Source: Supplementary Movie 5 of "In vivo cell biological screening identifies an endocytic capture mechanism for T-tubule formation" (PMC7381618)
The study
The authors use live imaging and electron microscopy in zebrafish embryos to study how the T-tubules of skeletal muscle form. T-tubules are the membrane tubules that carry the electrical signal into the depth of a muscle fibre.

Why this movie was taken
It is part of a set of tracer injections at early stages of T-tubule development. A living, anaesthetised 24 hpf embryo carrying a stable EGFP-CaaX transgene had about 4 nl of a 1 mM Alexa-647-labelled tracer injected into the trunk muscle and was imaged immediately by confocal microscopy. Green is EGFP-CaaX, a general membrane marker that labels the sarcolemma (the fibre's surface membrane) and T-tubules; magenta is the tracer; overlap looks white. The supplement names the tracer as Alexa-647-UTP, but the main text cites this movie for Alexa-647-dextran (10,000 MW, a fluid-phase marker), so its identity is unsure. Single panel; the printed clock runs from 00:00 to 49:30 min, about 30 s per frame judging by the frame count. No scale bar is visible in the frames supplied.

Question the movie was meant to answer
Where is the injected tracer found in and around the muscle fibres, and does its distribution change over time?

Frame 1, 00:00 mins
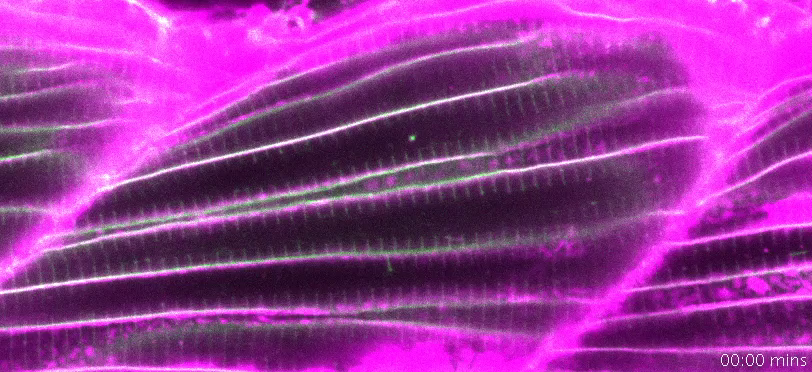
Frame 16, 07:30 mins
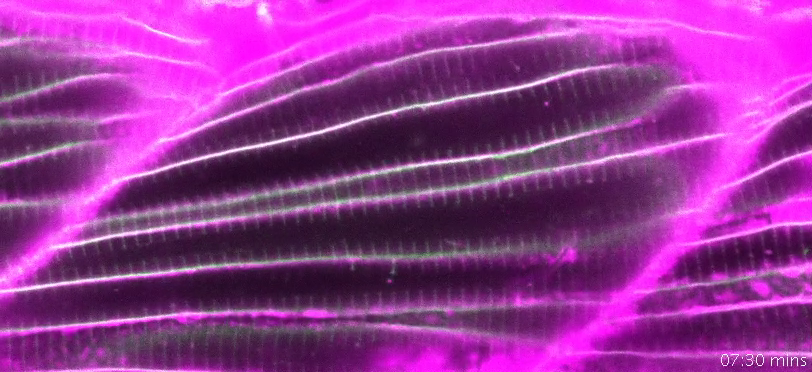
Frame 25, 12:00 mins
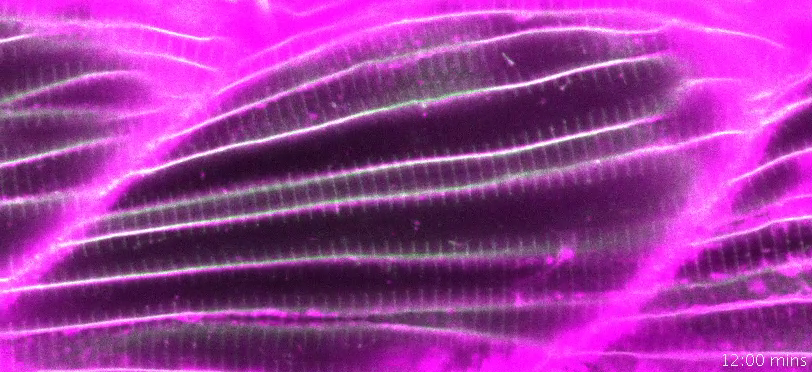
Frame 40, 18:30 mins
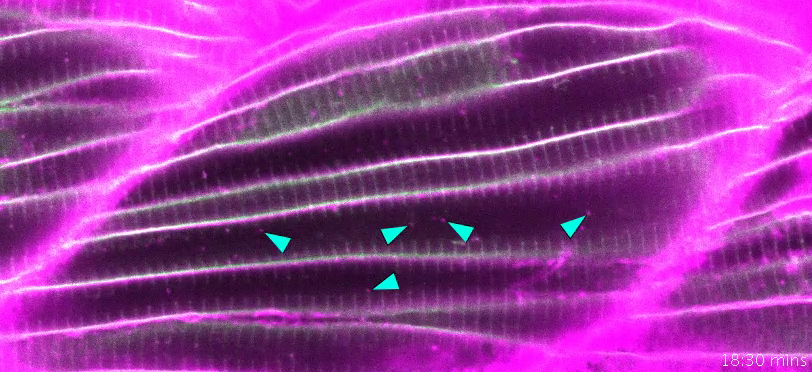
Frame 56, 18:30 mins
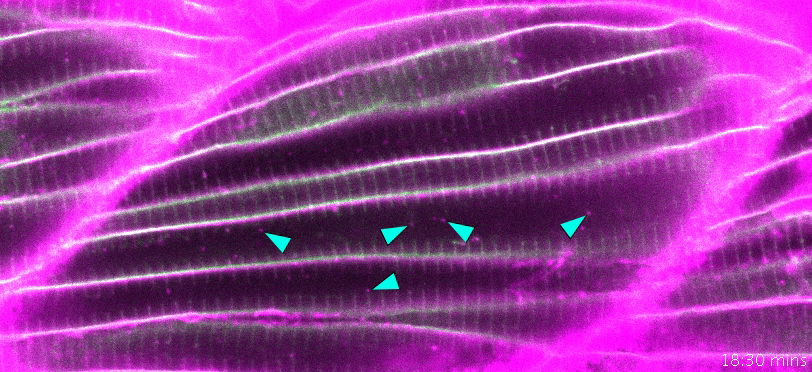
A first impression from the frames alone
Tracer builds up at the tip of an over-long tubule, then moves back toward the sarcolemma with it. Seen: one EGFP-CaaX tubule already projects beyond its neighbours at 00:00. A faint tracer spot at its tip becomes several times brighter by 06:30-07:30, swings with the tip, then moves back as the tubule shortens, and both are lost by about 10:00. Inference: fluid may enter an endosome through a T-tubule tip, or an open tubule end may swell and then collapse. The brightening and the backward movement together are harder to explain by a passing vesicle than a single coincidence would be. Tilt out of the section remains possible.

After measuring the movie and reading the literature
Tracer-filled vesicle beside one long T-tubule tip
In one living fish muscle fibre, a small tracer-filled spot stayed within about a micrometre of the tip of one unusually long surface tubule, brightened and then lay beside it before both faded from view; the tubule soon reappeared near its old length, and whether tracer passed between them is untested.

What could not be tested comes first. This is one event, in one fibre, in one optical plane. There is no endosome marker, no z-stack and no photobleaching, and the other two movies opened carry no tracer. So a fluid link between tubule and vesicle is neither shown nor excluded.

What is seen: one T-tubule in the lower fibre reaches about 2.5 µm into the cell, past its neighbours, and a faint spot lies beyond its tip from 01:00. Over eight minutes the tracer there rises from 13-23 to 78-96 grey levels, above noise and not clipped.

The spot is not the tubule's end. In 15 of 17 measured frames its centre lies 0.6-1.3 µm from the tip, and it changes sides: left, right, left. It also carries EGFP-CaaX, so it is probably a membrane-bounded vesicle. At 08:30-09:00 it lies beside the tip with a green bar between them. It moves about 10 px toward the surface while the tubule shortens by 1-3 px, so it is not simply pulled back. Both fade at 10:00, but the tubule is back near its old length by 12:30. Tilting out of the section explains this more easily than collapse and regrowth: ordinary tubules stay sharp, and another long tubule appears and vanishes within single frames.

Did the vesicle gain tracer? For: EGFP has no trend over frames 8-19 while tracer rises, and tracer/EGFP goes from 0.94 to 2.79. Against: between frames 10 and 11 the spot jumps sides and changes colour at once, as if one vesicle replaced another. Within frames 11-19 the ratio rises only 1.4-1.6 fold, both colours correlate (0.76), and a wider disk shows them rising alike. Focus could therefore explain much of it. The tubule shaft also gains tracer relative to EGFP (0.44 to 0.91), but one of two neighbour sets drifts upward too.

Does it repeat? A second vesicle near (410,225) ends with an EGFP-positive stem, but its ratio falls: one of two. Staying near the tip has a 4-12% chance in a random-step test.

The source paper already reports tracer in endosomes and says they 'might interact' with tubules; in review its authors said they could not conclusively show fission or fusion. Fig. 5g seems to crop this tubule out. Vesicles whose content changes during brief contacts are known elsewhere (PMC9359993). What is new is one measured example, not a mechanism. Most likely one or two endosomes lingered by a long tubule; filling through the tip is about one in ten.

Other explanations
1. Unconnected vesicle(s) passing or jiggling near the tip, brightening wholly or largely by entering focus: 30%. For: jump at frame 10-11; both colours correlated (0.99, 0.76); wide-disk tracer and EGFP rise alike in 11-19; many free vesicles later; weak confinement. Against: EGFP has no trend over 8-19 in two small-disk photometries.
2. Open tubule end that swells and collapses: 5%. For: the shaft gains tracer relative to EGFP (0.44 to 0.91, frames 1-20). Against: gap in 15 of 17 frames, side switching, return at near full length.
3. Fluid passed from the tip into a vesicle by brief fusion or budding: about 10%, overlapping with the best explanation. For: ratio rise, shaft rise, EGFP bar at 18-19. Against: no visible link until frame 18, after most brightening; the second vesicle's ratio falls, so colour ratios change for other reasons.
4. True retraction and regrowth of the tubule: 15%, a separate question from the vesicle. For: apparent length falls to 7.5-12.6 px in frames 21-24. Against: it dims as it shortens and is back at 17-18 px within about 2.5 min.
5. Noise, clipping, splicing: under 3%; no frozen frames before 39.

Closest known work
Nearest: PMC7381618 (source, opened): same movie; tracer-filled vesicles and possible interaction with tubules already stated. Left as new: one measured example at a tubule tip, with separation, side changes and two-colour signal.
PMC9359993 (passages read): kiss-and-run of Rab5 and Rab11 vesicles on SNX1 sorting endosomes, with vesicle fluorescence falling or rising during the kiss. Same: a vesicle staying at a tubule while its signal changes. Differs: worm and HeLa cells, tagged proteins, internal tubules, shown with genetic controls.
PMC10281672 (passages read): live tubules emerging from Cav3/Bin1 rings in myotubes; in the passages read, no fluid tracer and no vesicle at the tip.
PMC5249261, PMC4556691, PMC12238821, PMC2631153: abstracts from searches only, not opened. Seven searches found no live report of fluid loading an endosome at a T-tubule tip, but they cover only titles and abstracts of open papers.

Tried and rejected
Whole-frame puncta detection gave mostly tubule fragments and frozen-frame tracks. A stricter detector found 8 isolated vesicle tracks of 8 or more frames, tracer change 0.88-1.43 fold, but it did not recover the main spot, whose brightening is the case we can see, so it cannot serve as a valid negative control. The second vesicle (frames 21-36) was tested as a repeat and failed: tracer 43 to 65-77, EGFP 13 to 53-59, ratio 3.2 to 1.2. The tip tracker merged tubule and spot at frames 6 and 14. The claim that ordinary tubules show no tracer gain was dropped: the bottom set is flat (0.92-1.04), but the upper set drifts 0.71 to 0.92 with scatter, so the long tubule's larger rise is only suggestive. Random-step null: weak.

